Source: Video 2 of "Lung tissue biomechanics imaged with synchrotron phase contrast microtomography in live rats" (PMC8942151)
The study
The authors image the lungs of live, anaesthetised, mechanically ventilated healthy rats by synchrotron phase-contrast CT (6 µm voxels), with breaths triggered by the ECG, and compute local deformation of airspaces and blood vessels by registering successive 3D images.

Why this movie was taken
It is one of two computed strain-map animations. The text assigns Video 2 to airspaces and Video 3 to blood vessels, but the coloured structures here could instead be the vascular (non-air) segmentation; this is unsure. It is a single-panel rendering, not raw CT. Colour is local volume change relative to the start of the breath, Δv(t)/v(t=0), from -2 (blue, smaller) through 0 (green) to +2 (red, larger); units are not printed. Near-zero values seem to be drawn dark (inferred). Reconstructions are 10 ms apart, 78 per breath of about 0.76 s, with two heartbeats per breath; playback timing is not stated. No clock or scale bar; the full CT field is 15.36 mm wide.

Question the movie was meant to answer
How does local strain vary across the segmented lung structures and over time during a ventilated breath?

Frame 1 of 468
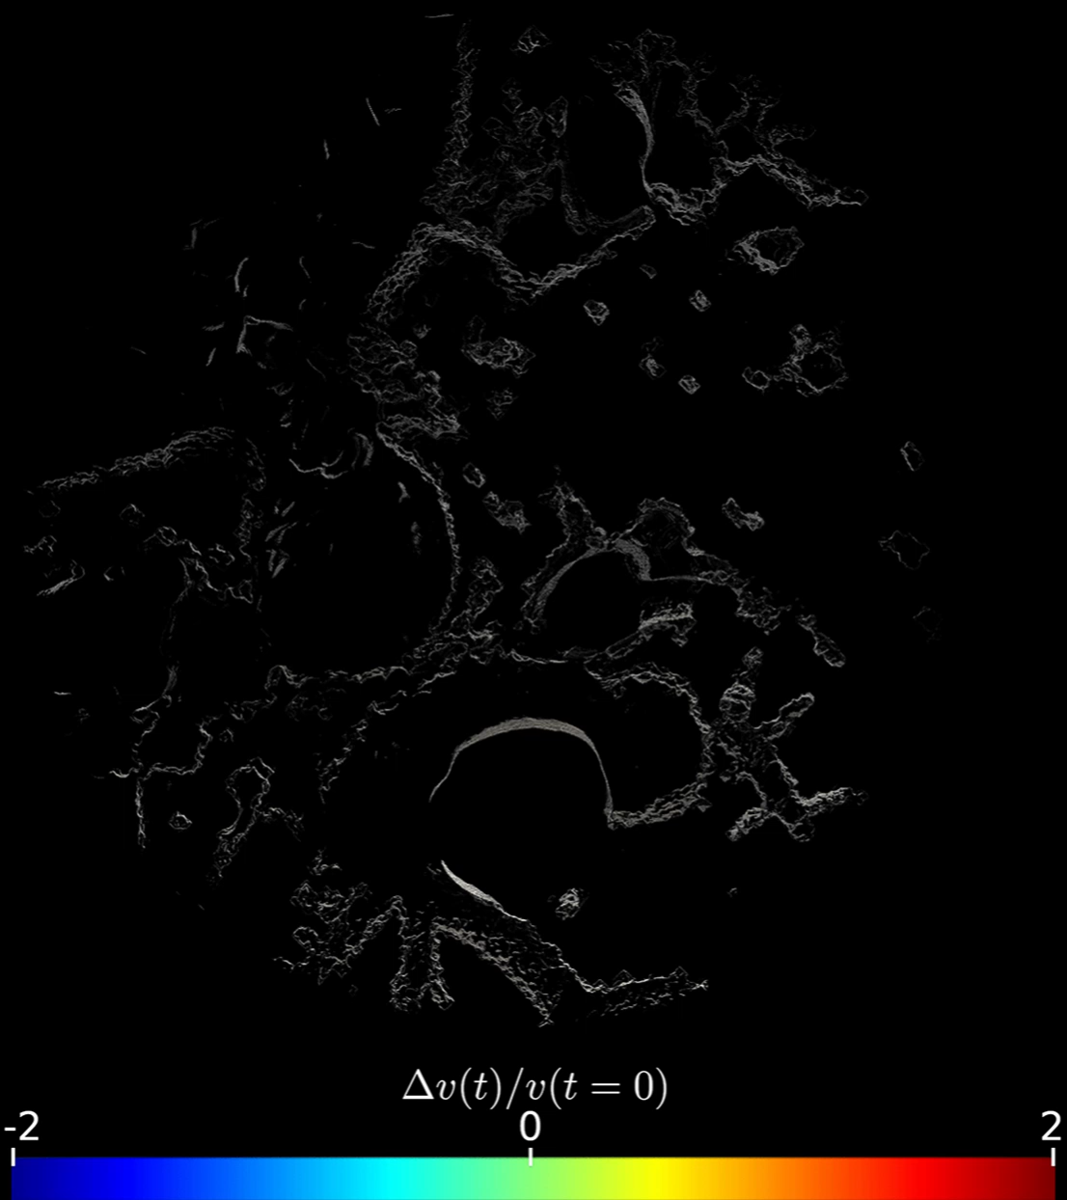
This is the lung of a live, anaesthetised rat. Airways branch down to alveoli, and pulmonary arteries and veins run through the same elastic tissue. The ventilator raises airway pressure and pushes gas into the airspaces. Stretched elastin and collagen, together with surface tension moderated by surfactant, then recoil to drive expiration. Because alveolar walls share septa and tether vessels and airways, an expanding region pulls on its neighbours. The heart adds its own pushes, beating twice per breath here, both against adjacent lung and through pulsing vessels. The experiment asks how these loads divide locally, by tracking the volume change of each piece of tissue against its own volume at the start of the breath.

The lung is now at or very near that reference state: its surfaces are drawn only as faint outlines, with no clear expansion or compression anywhere. That means no change yet, rather than tissue free of stress, since ventilated lung normally holds some gas and tension at end-expiration. Smooth, curved walls bound large airways, while rough, pitted surfaces probably mark where alveoli abut vessels. The small isolated rings are probably finer branches cut across. The companion CT and airspace map of this section settle what is mapped here: the heart and blood vessels, with air-filled bronchi and alveoli left blank.

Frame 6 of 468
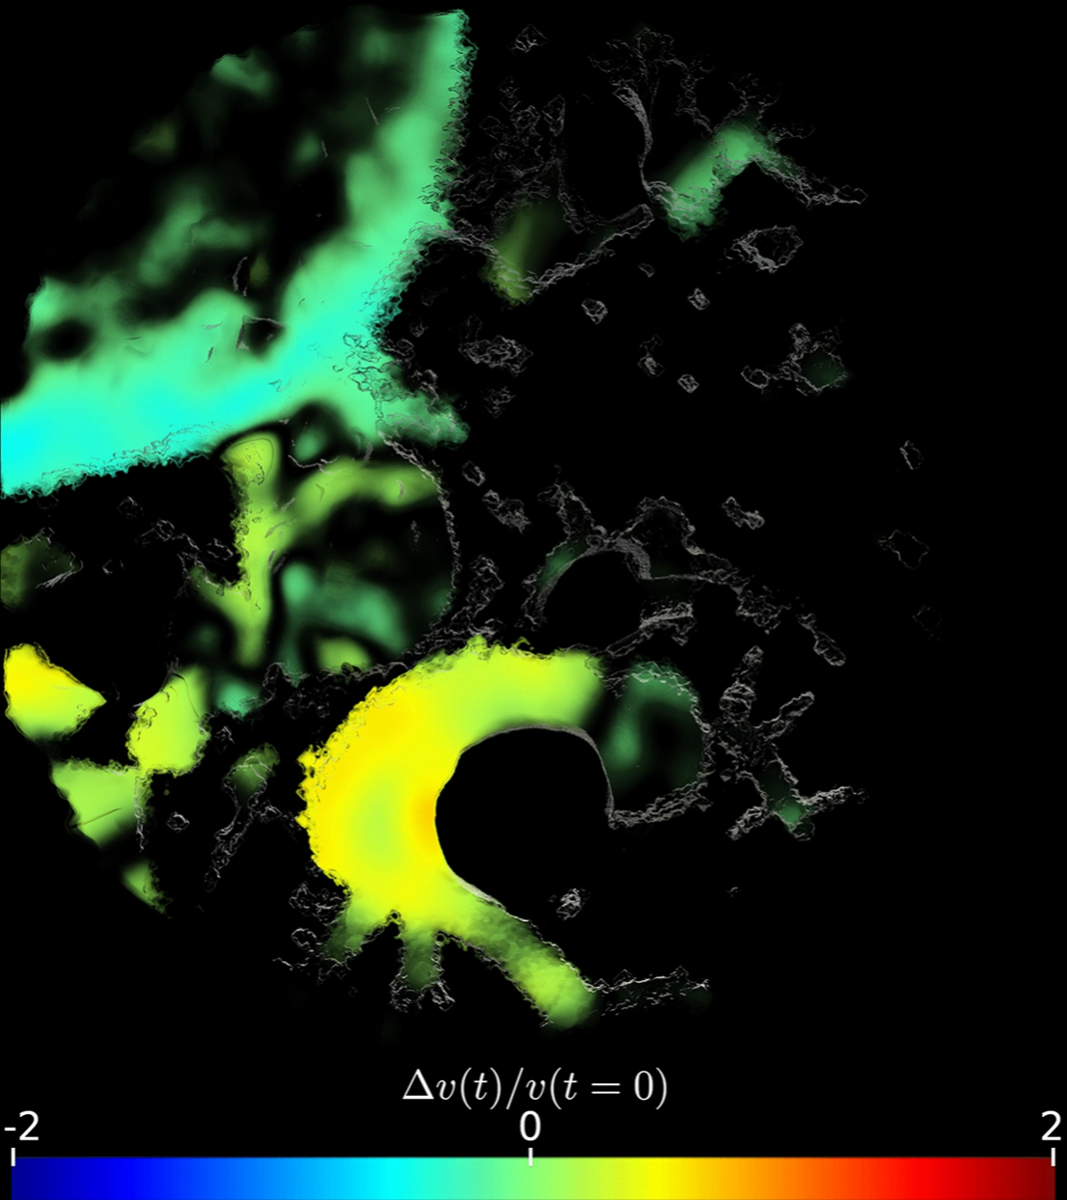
The tissue starts to deform unevenly: one arm of a thick vessel curving around a large bronchus swells, together with its branches, while the heart, the broad mass nearby, loses apparent volume along its margins. Most small, distant profiles remain near their starting volume. Uniform inflation would not easily give this opposed, local pattern. Ejection is also an unlikely cause this early, because the heart's border has moved only about 0.04 mm. A vein refilling as the atrium relaxes could swell one vessel first, though this is a guess. Vessel tethering during early inflation, or cardiac motion shearing neighbouring tissue, could also contribute.

On CT the swelling arm's cross-section grows by only about a tenth, while its mapped gain is roughly four times larger, and the scale passes −1, which no real volume loss can. The direction of these changes is therefore more trustworthy than their size.

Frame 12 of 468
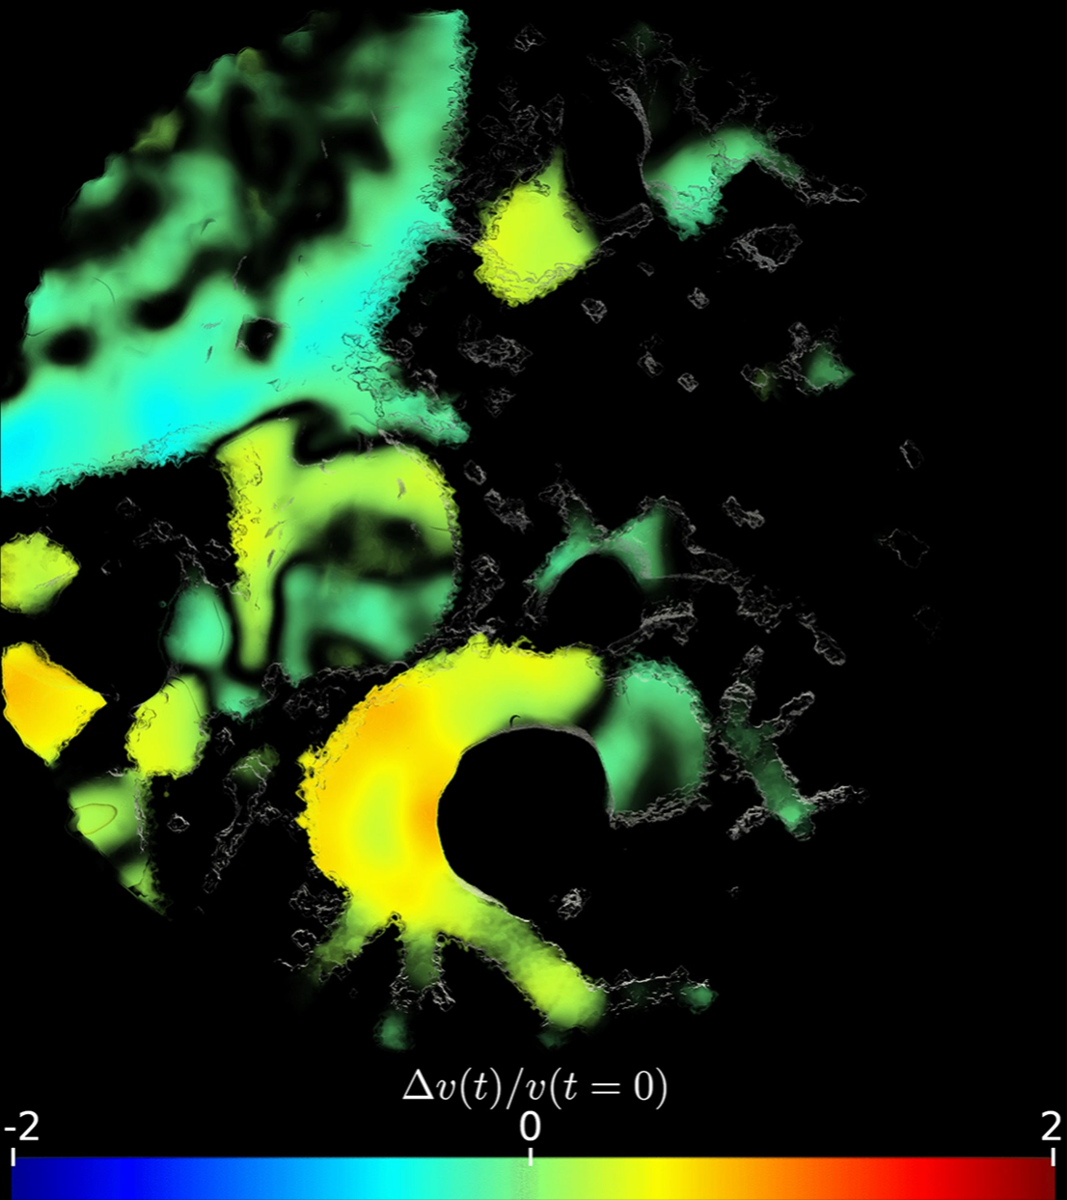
The same opposed loading is building up: regions that were swelling have mostly swollen further, and regions that were shrinking have mostly shrunk further. The heart loses apparent volume through more of its interior, while the vessel around the bronchus expands slightly more along its curve. A separate profile beyond the heart, barely strained before, now clearly enlarges. Across the bronchus from the swelling arm, the neighbouring arm contracts slightly, as do several small branches.

Even inflation would not readily enlarge one side of a bronchus and shrink the other. A vein refilling while a neighbouring artery is still running off could do so, and fits a heart whose border has still hardly moved. Cardiac motion that stretches some vessels and squeezes others remains possible, and the map cannot yet separate these.

In the rounded structure beneath the heart, swelling and shrinking zones meet without an anatomical boundary. Blood and soft tissue are nearly incompressible and give registration little internal texture, so that internal pattern is less trustworthy than the differences between separate vessels.

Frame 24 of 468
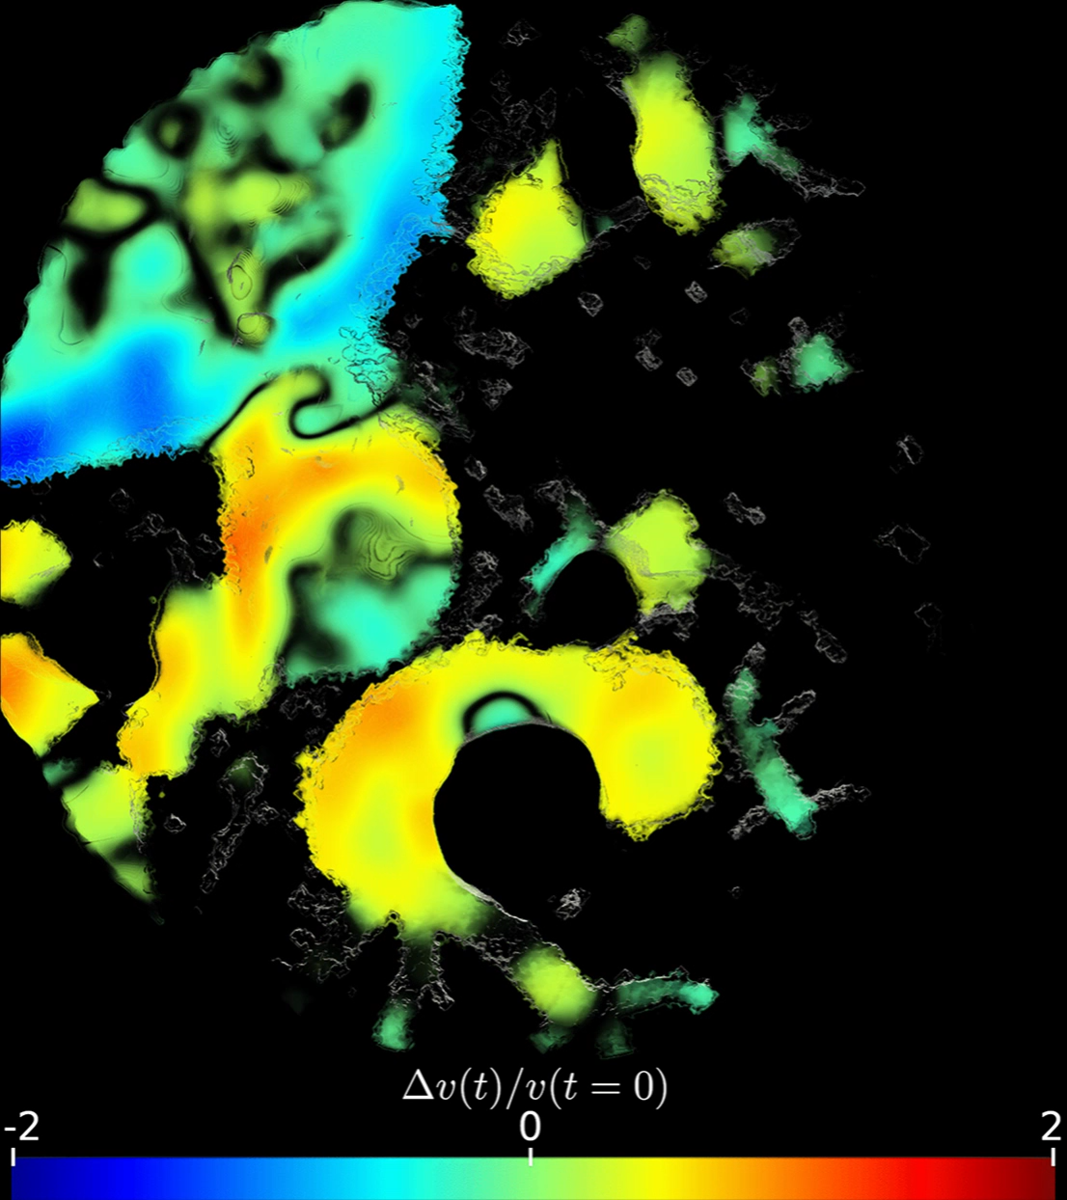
Ventricular ejection has probably begun, and the large vessels now swell together. Strain first deepened modestly in the pattern already present; then the far arm, across the bronchus, switched from shrinking to swelling, as did the vessel beside the smaller bronchus and another in the upper lung. These switches all fall within one 10 ms step at about 40 ms, the same step in which the heart's border starts to draw back.

On CT the far arm's cross-section grows by about 15% in that step, while the heart-side arm, which had swelled earlier, stops growing. The two arms are therefore probably different vessels lying against one bronchus: an artery filled by ejection on the far side, and a vein that refilled just before it on the heart side. That remains an inference, since unenhanced blood shows no wall between them.

The nearby branches fall back toward baseline and some small distal ones shrink, so the pulse, if present, is not visibly expanding them. Cardiac displacement misread by registration remains possible, especially where the heart's margin shows its largest losses.

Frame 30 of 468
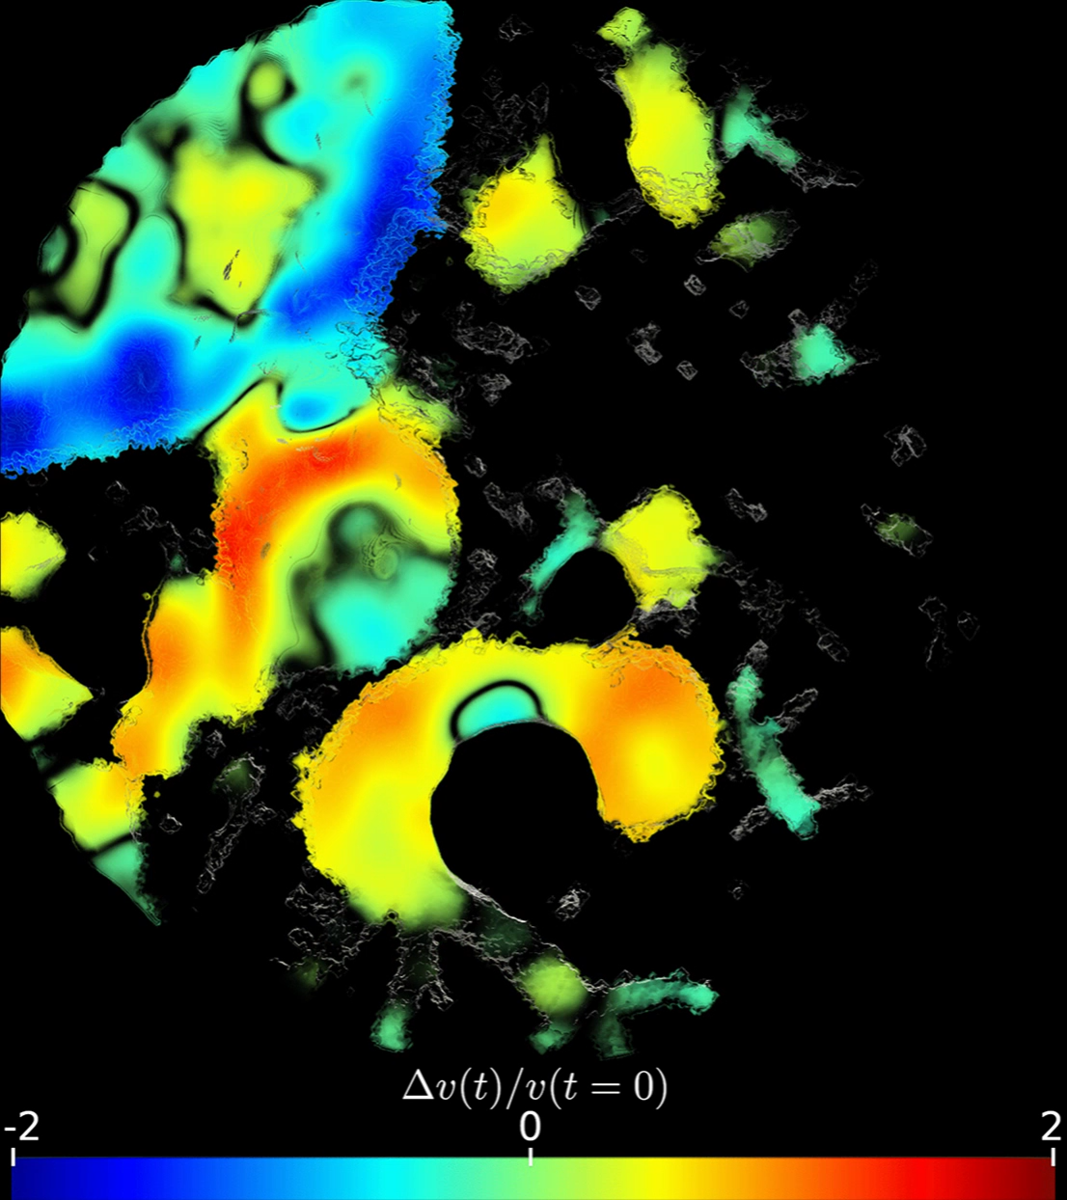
Ejection probably continues, loading the heart and its neighbours further over one 10 ms reconstruction step. The heart's margins lose much more apparent volume and its lung border draws back by about another 0.15 mm, with nearby vessels shifting toward it, as tethered lung would. The far arm around the bronchus expands most, growing again by about a tenth on CT, which fits an artery receiving blood.

The rim of the rounded structure under the heart also swells more strongly. CT shows no separate vessel there: the structure is one smooth body continuous with the heart, probably an atrium or great vein, so its bright rim is a zone of strain rather than a vessel. The companion airspace map starts to rise steeply in the same period, so inflation now overlaps the beat.

Small branches stay mildly reduced, so expansion still favours large vessels. An enlarging core sits inside the shrinking heart; it could be chamber motion, but registration has little texture there, and margin losses beyond −1 cannot be true volumes.

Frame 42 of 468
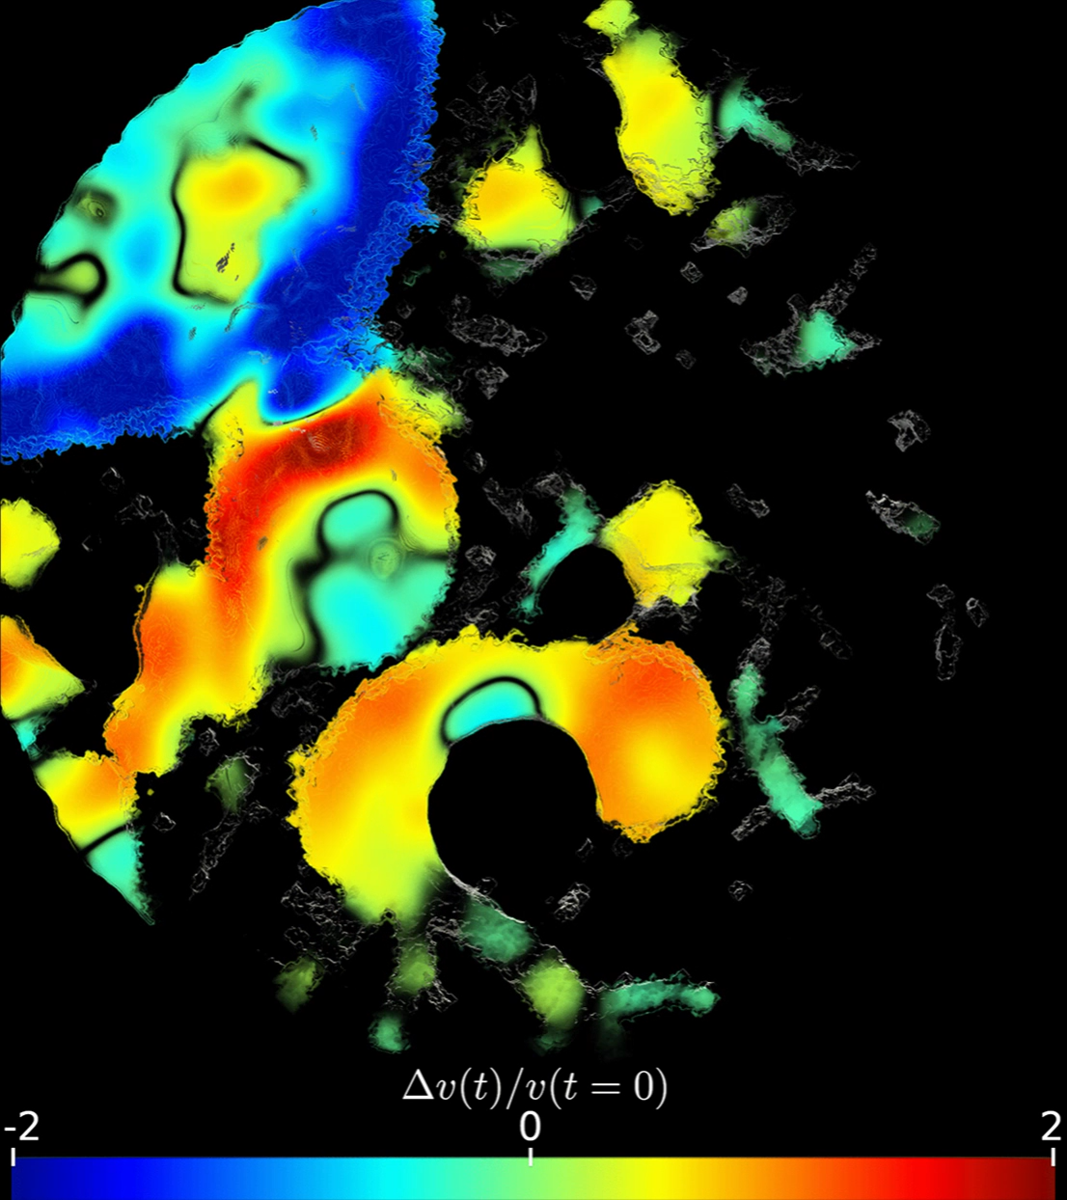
The same load keeps building over about 20 ms: the heart shrinks further along its margins and its border retreats by about 0.27 mm, while the rim of the rounded structure swells most where the two meet. The core inside the heart expands more strongly but over a smaller area. Neighbouring vessels drift toward the retreating surface, as tethered lung would.

At roughly 70 ms into an ECG-triggered breath, this probably still reflects systole. The far arm of the crescent gains only a little more, as an artery nearing its systolic peak would, and small branches remain mildly and mixedly strained, so the load stays central. The companion airspace map is climbing steeply too, so inflating lung surrounds the beating heart and could add to the traction. Extreme gain and loss side by side could also come from registration smearing a moving boundary.

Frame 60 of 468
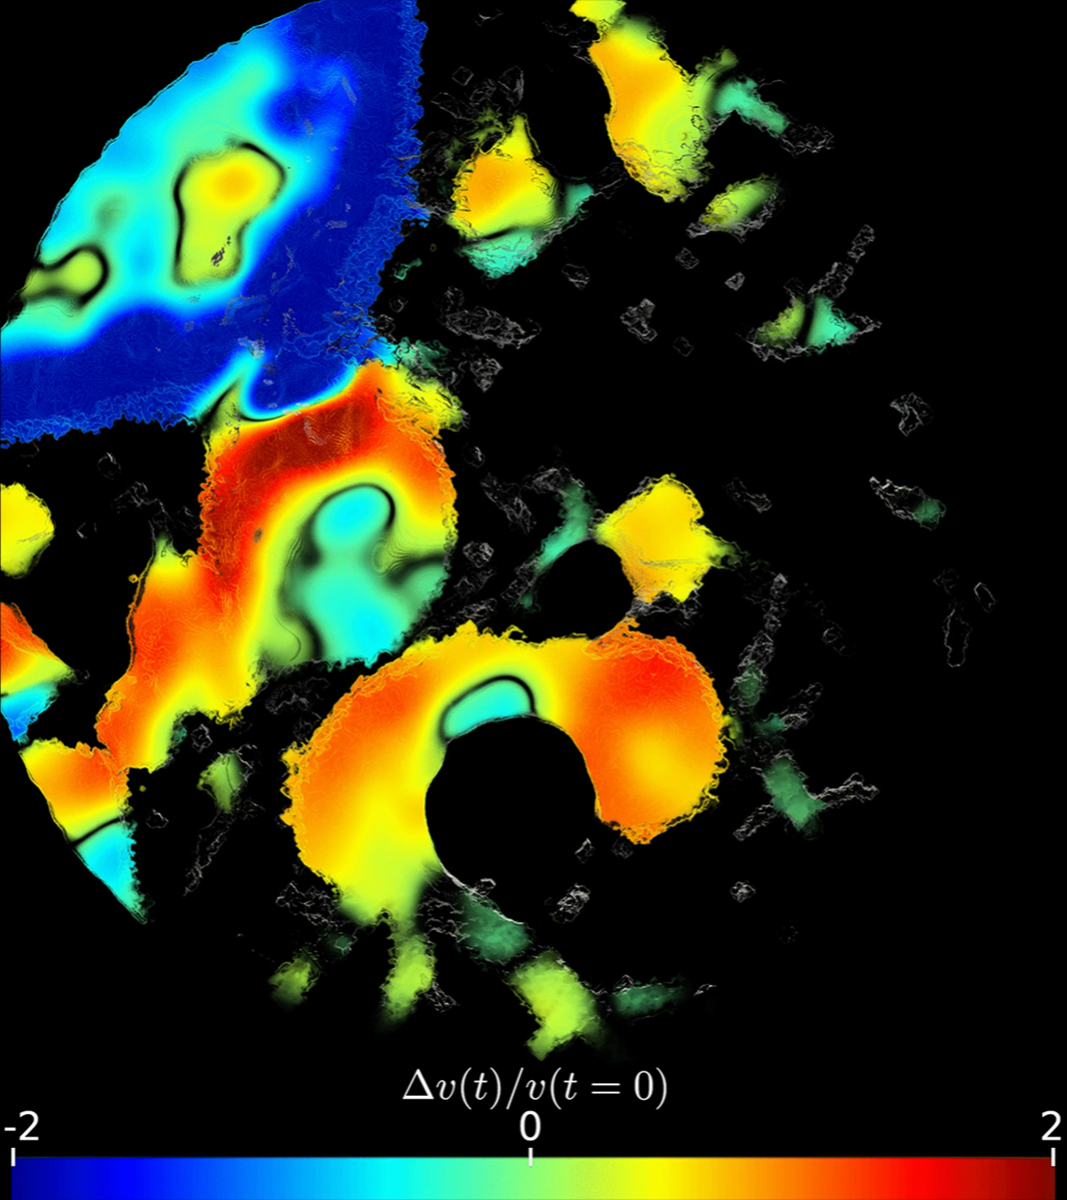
The central load keeps deepening over about 30 ms, and the wider lung joins in. The heart loses apparent volume through most of its thickness near the lung, and its border retreats by another 0.3 mm. Its expanding core narrows without gaining much strength. The rim of the rounded structure swells over a longer stretch, and both arms around the bronchus gain again, the far one by about a tenth on CT, while the bronchus itself barely changes calibre.

Further out, one branch below the bronchus enlarges, another beside it fades toward baseline, and a distal one splits into swelling and shrinking halves. On CT these lower branches are sliding out of the fixed section in this period, yet the map goes on drawing them, so it follows the tissue and its branch changes are not simply new segments entering view. Inflation carrying tissue along the body axis, combined with cardiac traction, could strain thin branches this way.

At nearly 100 ms, no part of the main pattern has reversed. The airspaces have reached about half of their eventual expansion on the companion map, so ejection and inflation both act. Margins are near the scale's lower limit, so further loss there may be hidden.

